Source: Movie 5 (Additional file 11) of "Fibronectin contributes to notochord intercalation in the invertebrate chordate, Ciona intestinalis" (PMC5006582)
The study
The authors characterise the fibronectin (Fn) gene of the tunicate Ciona and test what it does in the notochord. Fertilised, dechorionated eggs are electroporated with plasmids that express Cas9 in the notochord lineage (Brachyury promoter) and a guide RNA against Fn (U6 promoter).

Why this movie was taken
To watch notochord cells live in an Fn-targeted embryo. Green is GFP driven by the Brachyury promoter, marking notochord-lineage cells that took up the plasmids; in this embryo it was incorporated on one side only, so opposing notochord cells are unlabelled. Red is FM4-64, a membrane dye. Single confocal view, described as an optical section, one frame per minute for 3 h (clock 0 to 3 h). Scale bar 50 µm. The small panel at top right is a display overview. Neighbouring embryos are partly in view. No control embryo is shown.

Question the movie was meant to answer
How do the labelled notochord cells behave, in shape, position and relation to opposing cells, over time when Fn is targeted?

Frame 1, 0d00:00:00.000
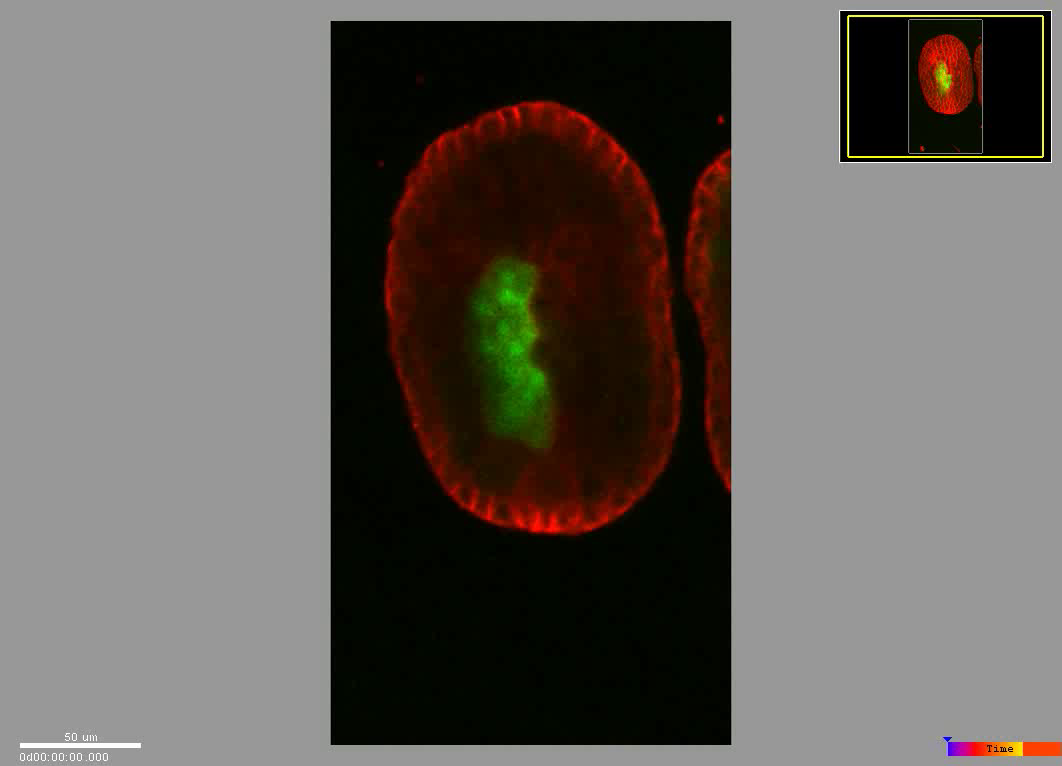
The Ciona notochord is built from just 40 cells, which arise from left and right precursors. Earlier work shows that after their final divisions these cells crawl mediolaterally, wedge between partners from the other side and form a single-file rod that helps lengthen the tail. Intercalation needs polarised protrusions and a matrix boundary around the notochord; fibronectin, which cells bind through integrins, is a candidate part of that matrix. Here Cas9 targets Fn in notochord cells that took up the plasmids. Because fibronectin is secreted, unlabelled neighbours could still supply some, and GFP reports plasmid uptake, not a confirmed loss of Fn.

The embryo is still a compact oval about 180 µm long with no tail extending, probably a neurula before or early in intercalation. FM4-64 outlines a continuous epidermis of closely packed cells but labels the interior weakly, so the opposing notochord cells cannot be made out. Brachyury-driven GFP shows that the labelled cells have taken on notochord fate. They lie as a cohesive block about 80 µm long on one side, several cells together and not yet a single row. Their edge toward the embryo's middle is scalloped, as expected of rounded cell ends facing the presumed unlabelled partners. Whether these cells will cross and interleave is the test.

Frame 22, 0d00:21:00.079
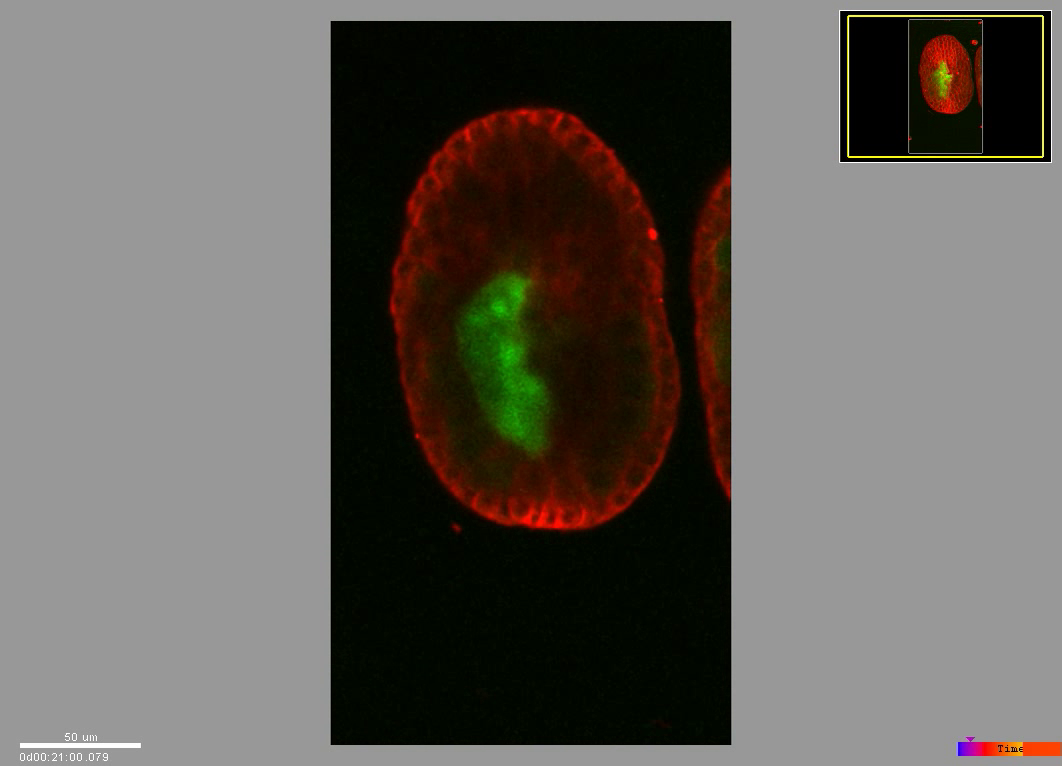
The labelled notochord cells are reshaping as a group but have not yet intercalated. Over 21 minutes their block gradually bends into a crescent: its outer border bulges several micrometres toward the flank epidermis and one end tapers, while its length stays near 80 µm. Its midline-facing edge remains scalloped, and no labelled cell has clearly crossed into the opposing side. The cells therefore stay cohesive, without the lengthening expected once intercalation is well under way.

The outward bulge probably reflects cells rearranging or elongating mediolaterally within their own half, or pressure from surrounding tissues. A slight tilt or change in depth of the embryo could also contribute, since one optical section captures only part of the block. The embryo itself is slightly narrower, with a faint indentation in one flank, perhaps an early trunk–tail boundary, but no tail is extending. Staying on one side this early could simply be normal timing, so it does not yet show an effect of targeting Fn.

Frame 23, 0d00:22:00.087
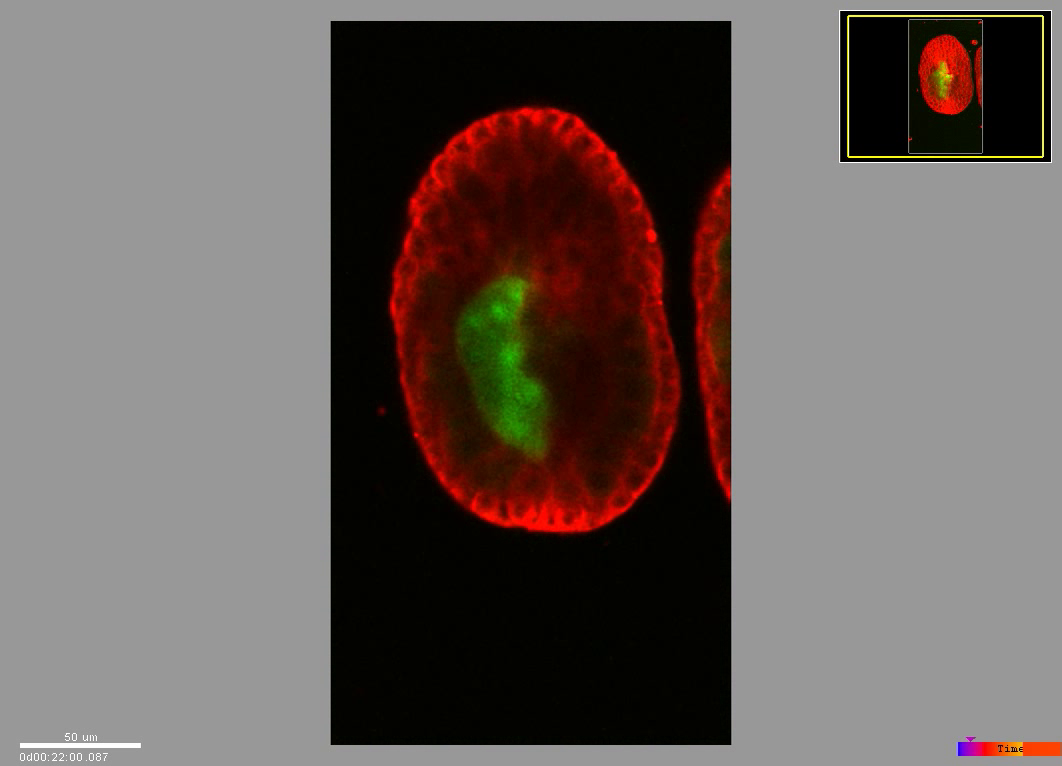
The labelled notochord cells did not visibly change in this minute. They keep their crescent outline, scalloped midline-facing edge and length near 80 µm, and none has crossed toward the opposing side. That fits a process running over tens of minutes, since the earlier bend built up gradually, and says nothing yet about Fn.

FM4-64 signal rises abruptly in both this embryo and its neighbour while GFP stays about the same, so this is probably a change in detection or dye supply, not new membrane. It does make more of the anatomy readable: the epidermis is a continuous single layer of closely packed cells, and faint outlines of larger, rounded cells now appear inside, ahead of and beyond the ends of the notochord block. The opposing notochord cells still cannot be separated from the tissue beside them, so their side of the midline remains inferred.

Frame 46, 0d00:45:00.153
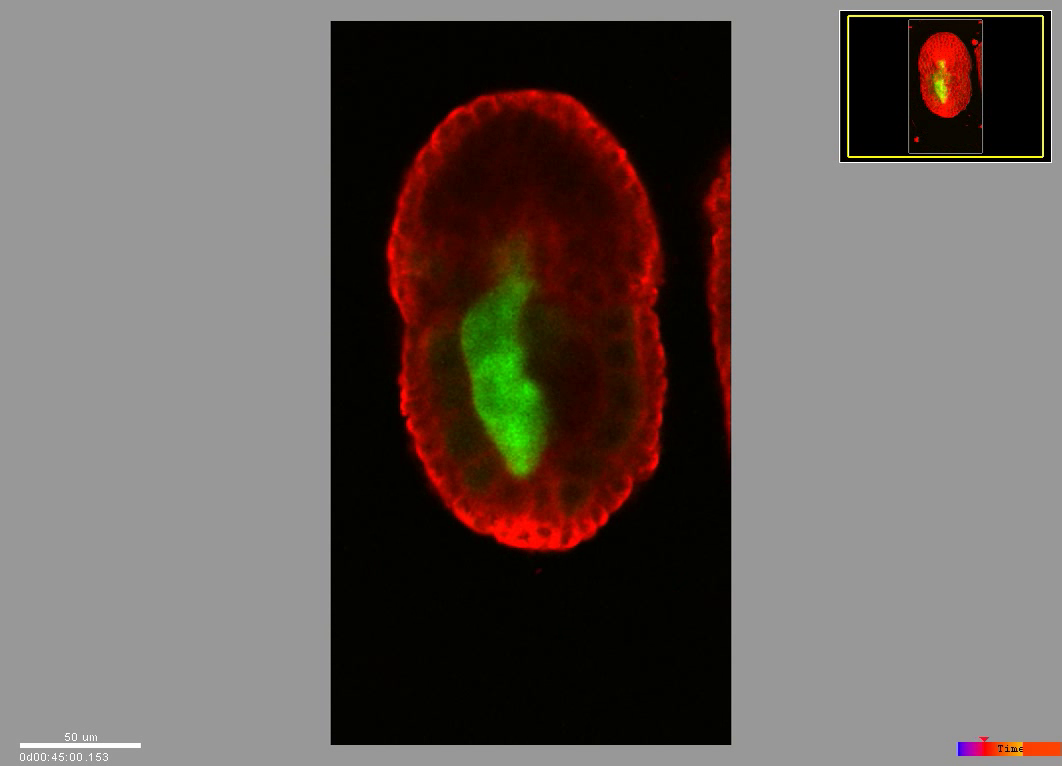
The embryo is now setting off its tail from its trunk, while the labelled notochord cells lengthen only slightly as a group and stay on their own side. Opposite flanks pinch in beside the front of the block, and the whole embryo gradually stretches from about 177 to 190 µm and narrows a little. Rows of large cells, probably tail muscle, become clearer beneath the flank epidermis and mark the rear half as the future tail.

The crescent straightens into a spindle about 82 µm long with a tapered rear tip, and a faint GFP extension appears ahead of it, perhaps notochord cells partly out of the plane. The midline-facing edge keeps its lobes, with no labelled cell reaching the far muscle row. Slight convergence within one half is the likely process, still compatible with normal early timing. GFP brightens, probably as reporter accumulates.

Late in the interval, tail epidermal cells bulge outward, perhaps rounding for division or under stress.

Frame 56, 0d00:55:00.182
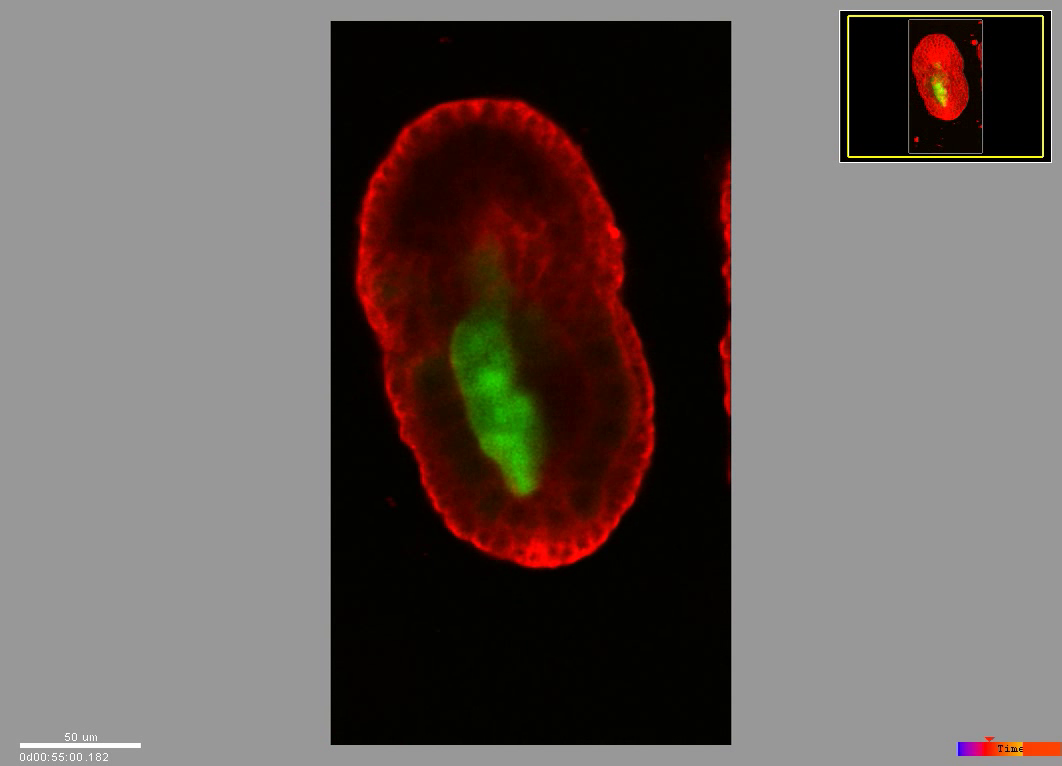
The labelled notochord cells remain on their own side while the embryo goes on shaping its tail. The block becomes slightly slimmer and its rear end more drawn out, but it is still about 80 µm long. Its midline-facing edge keeps a stepped outline, with no lobe clearly interleaved with the opposing half. The cells may be packing together within their half, without yet forming the thin, elongating row expected from full intercalation. That is still no proof of an Fn effect at this stage.

The waist between trunk and tail becomes sharper on the flank opposite the block, and the embryo lengthens slightly, to about 197 µm. It also tilts by roughly ten degrees, mostly as a whole, so this is not tail bending. Cell borders ahead of the notochord become clearer, perhaps from deeper dye entry or a shifted section. The late GFP drop is too abrupt to be reporter loss, so a depth or detection change is likelier.

The earlier epidermal bulges have largely smoothed out, which argues against progressive damage.

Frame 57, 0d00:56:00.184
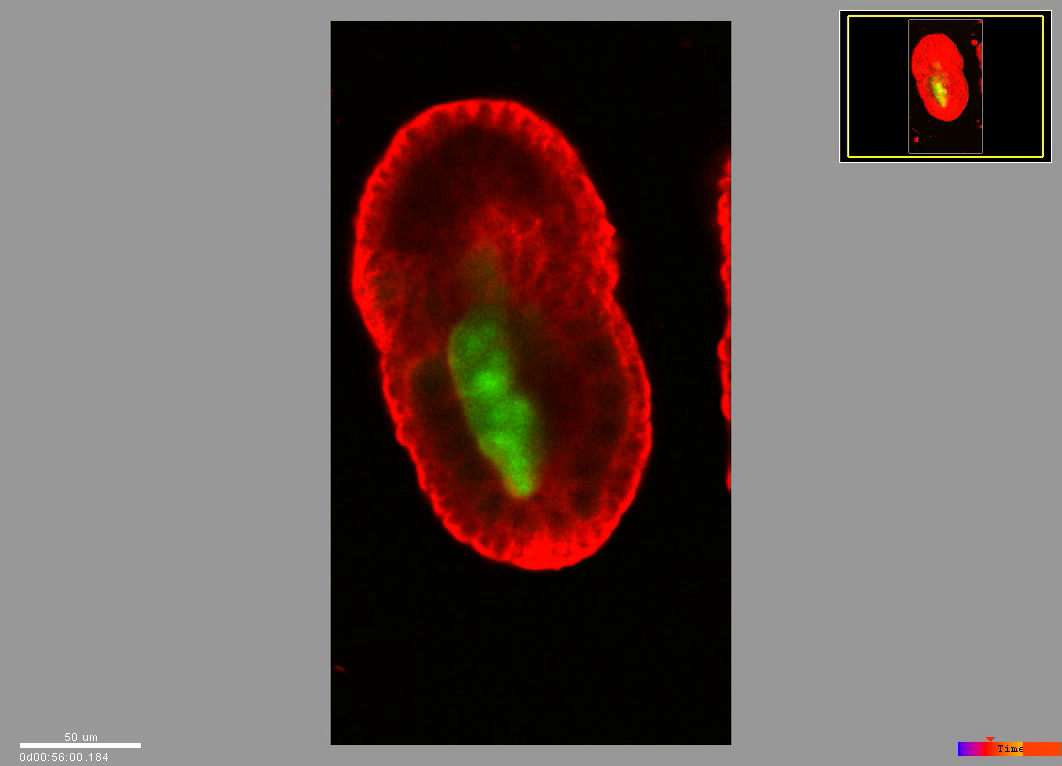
The labelled notochord cells did not measurably rearrange in this minute. Their block keeps its stepped midline-facing edge, tapered rear tip and length of about 80 µm, and no labelled cell newly enters the opposing side. One minute is short for cells that have been reshaping over tens of minutes, so this pause says nothing about Fn.

FM4-64 signal jumps again in this embryo and its neighbour together, while GFP hardly changes. As at 22 minutes, this points to detection or dye supply, and the apparently thicker epidermis is probably just brighter signal. The tissues around the notochord are easier to read: large, weakly stained cells, probably tail muscle, lie between the block and its nearer flank and along the far flank, while slender cell borders converge on the midline ahead of the notochord, in the trunk. The opposing notochord cells still lack resolvable borders, so the stepped edge cannot yet be matched to individual partners.

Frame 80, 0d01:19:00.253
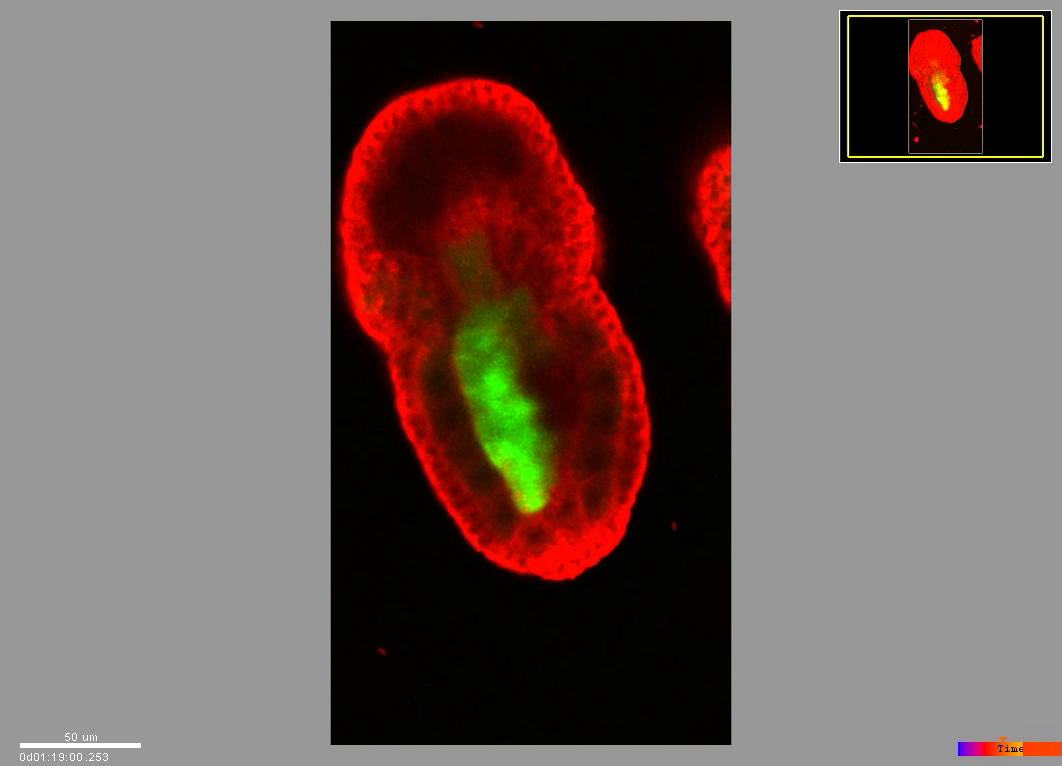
The labelled notochord cells now lengthen measurably as a group, in step with the growing tail. Their block extends by roughly 10%, from about 81 to 90 µm, mostly rearward, while the embryo stretches from roughly 199 to 212 µm, its tail narrows slightly and the waist deepens on both flanks. The block does not thin much, so this is modest convergence and extension, or partly passive stretching, not yet a single-file rod.

The block's two borders differ. The side facing the nearer muscle stays smooth, as expected of a tissue boundary cells do not cross, whereas the midline-facing side becomes more jagged, with short lobes separated by unlabelled notches. Those lobes could be early wedging between opposing partners, but none spans to the far muscle row. Faint GFP on the midline side of the block's front comes from labelled cells lying mostly outside this section: a GFP-only movie of the same embryo, apparently spanning more depth, shows them clearly. One section therefore understates how far labelled cells reach.

GFP jumps by about 40% in one minute near 1:14 while the block's outline stays the same. That is too abrupt for reporter build-up and points to detection. Delayed intercalation cannot be judged without a control.

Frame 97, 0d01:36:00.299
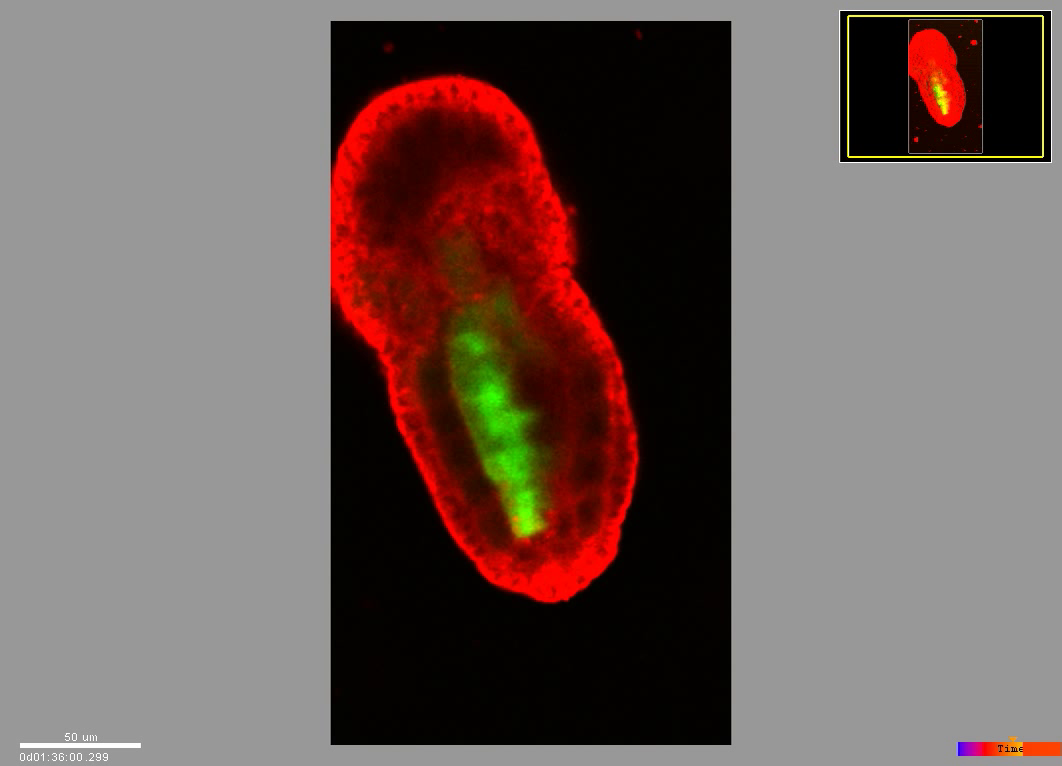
The labelled notochord cells keep extending and are stacking more clearly along the tail's axis, but they still occupy one side. The rear tip moves about 10 µm away from the trunk, and the bright block lengthens by about 7 µm, or some 8%, while slimming by about a tenth. The embryo grows from about 212 to 223 µm, only about 5%. The block therefore elongates proportionally more than the body, which favours some active convergence and extension on top of carriage by the lengthening tail.

The midline-facing lobes sharpen into a staircase. One mid-block lobe becomes a distinct point and persists for several minutes, which favours real cell ends over a fluctuation in signal. This probably reflects mediolaterally elongated cells wedging partway between opposing partners. An unlabelled strip, presumably those partners, still separates every lobe from the far muscle row, so intercalation looks partial at best.

Faint GFP persists ahead of the block, partly set off by FM4-64-stained borders. This supports weakly labelled cells there, though their identity is uncertain. Whether the incomplete crossing reflects Fn targeting remains open.

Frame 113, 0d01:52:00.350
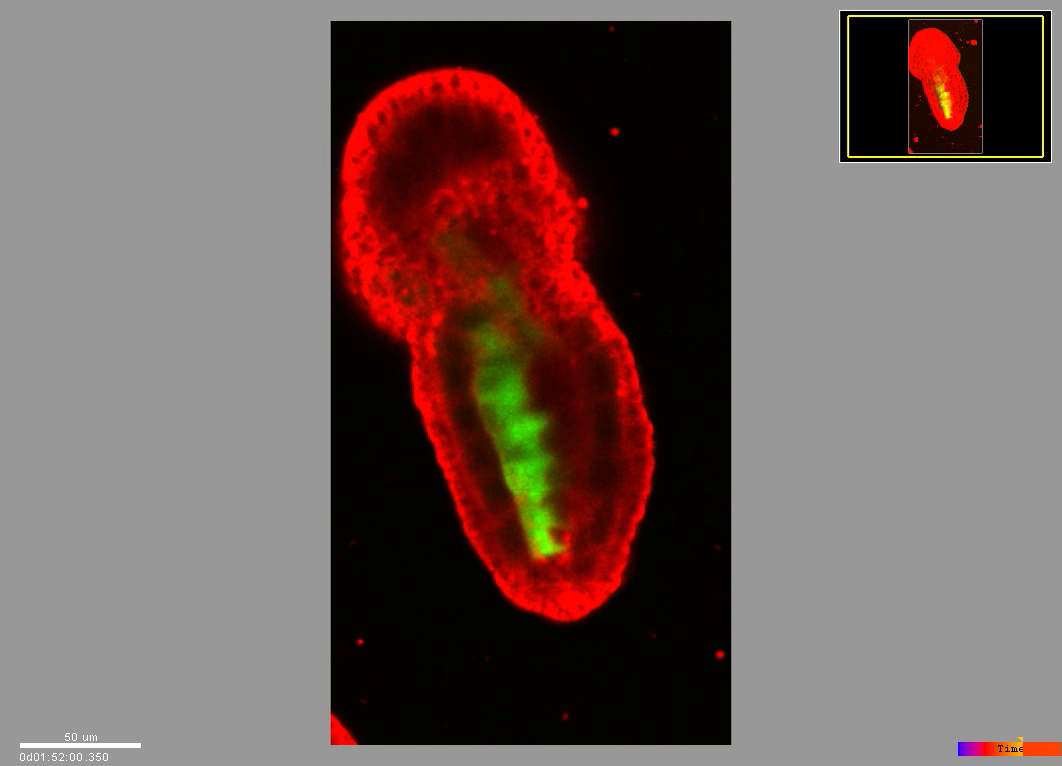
The labelled notochord cells become more distinctly wedge-shaped toward the midline, but they still do not complete a single file. Their lobes narrow into teeth with deeper unlabelled notches between them. At the rear, the last labelled cell gradually gains a hook toward the opposing half, with FM4-64-rich membrane or puncta in the notch beside it. These ends probably interdigitate with unlabelled partners, as in early intercalation, yet none reaches the far muscle row. The smooth border against the nearer muscle holds, so the tissue boundary looks intact there despite Fn targeting.

The block lengthens slightly, to about 100 µm, as the embryo grows to roughly 232 µm and its waist deepens beside the block. Active convergence and carriage by the tail could both contribute. Faint GFP still runs from the front of the block along the opposing side and into the trunk, so labelling may not be strictly one-sided. GFP dims toward the front, perhaps as those cells leave the section. Persistent teeth favour slow or partial intercalation over complete failure to move, but without a control neither can be attributed to Fn.

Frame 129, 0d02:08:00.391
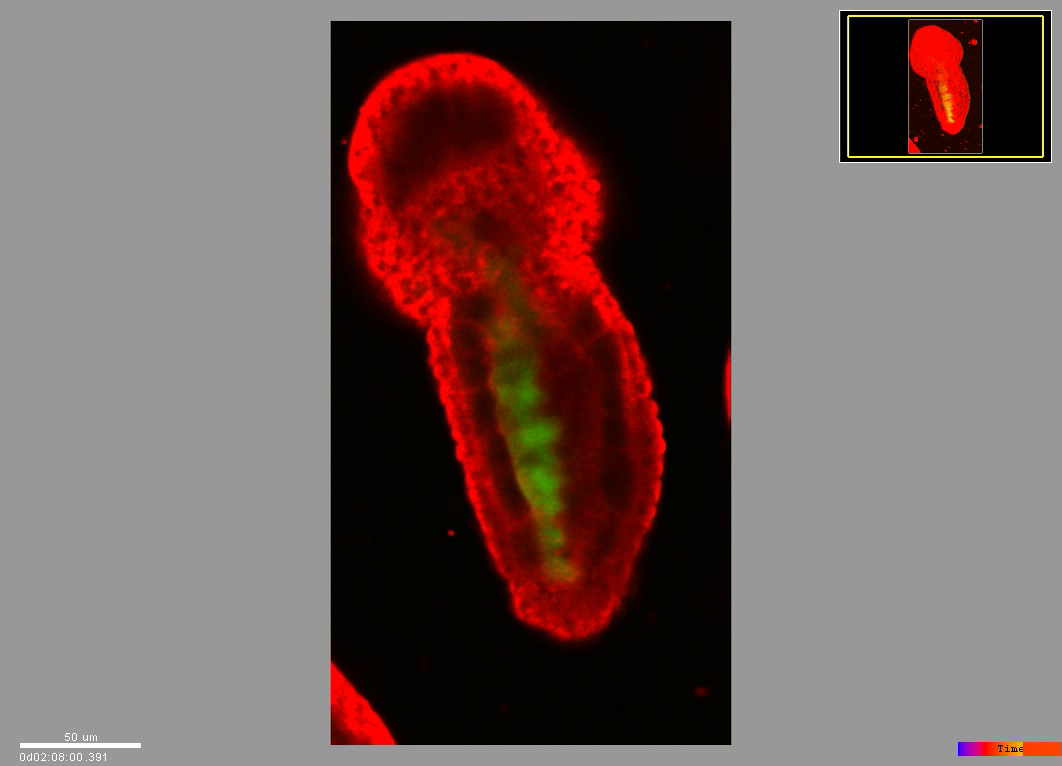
The labelled notochord cells keep lengthening as a column with the tail, but they remain stacked on one side. The embryo grows from about 232 to 247 µm and its tail narrows slightly. The spacing from the prominent mid-block cell to the rearmost cell rises from about 50 to 57 µm, so the cells spread along the tail, by wedging, passive stretching or both.

Separate lobes persist mid-block, with notches between them, and the rearmost cell still has a foot turned toward the midline. These shapes favour mediolaterally elongated cells partly wedged between unlabelled partners. A GFP-only movie of the same embryo, apparently spanning more depth, shows thin pointed processes reaching from several rear cells toward the midline. The softer teeth in this section therefore do not mean the cells have stopped making protrusions. An unlabelled strip still separates the lobes from the far muscle row, so none has clearly crossed fully, while the opposite border stays smooth against the nearer muscle.

GFP halves in a single minute near 2:02 with the column's outline and the FM4-64 signal unchanged, so detection probably changed and no reporter was lost. Tail epidermal cells bulge more along the flanks, perhaps rounding as the sheet is remodelled around the narrowing tail.

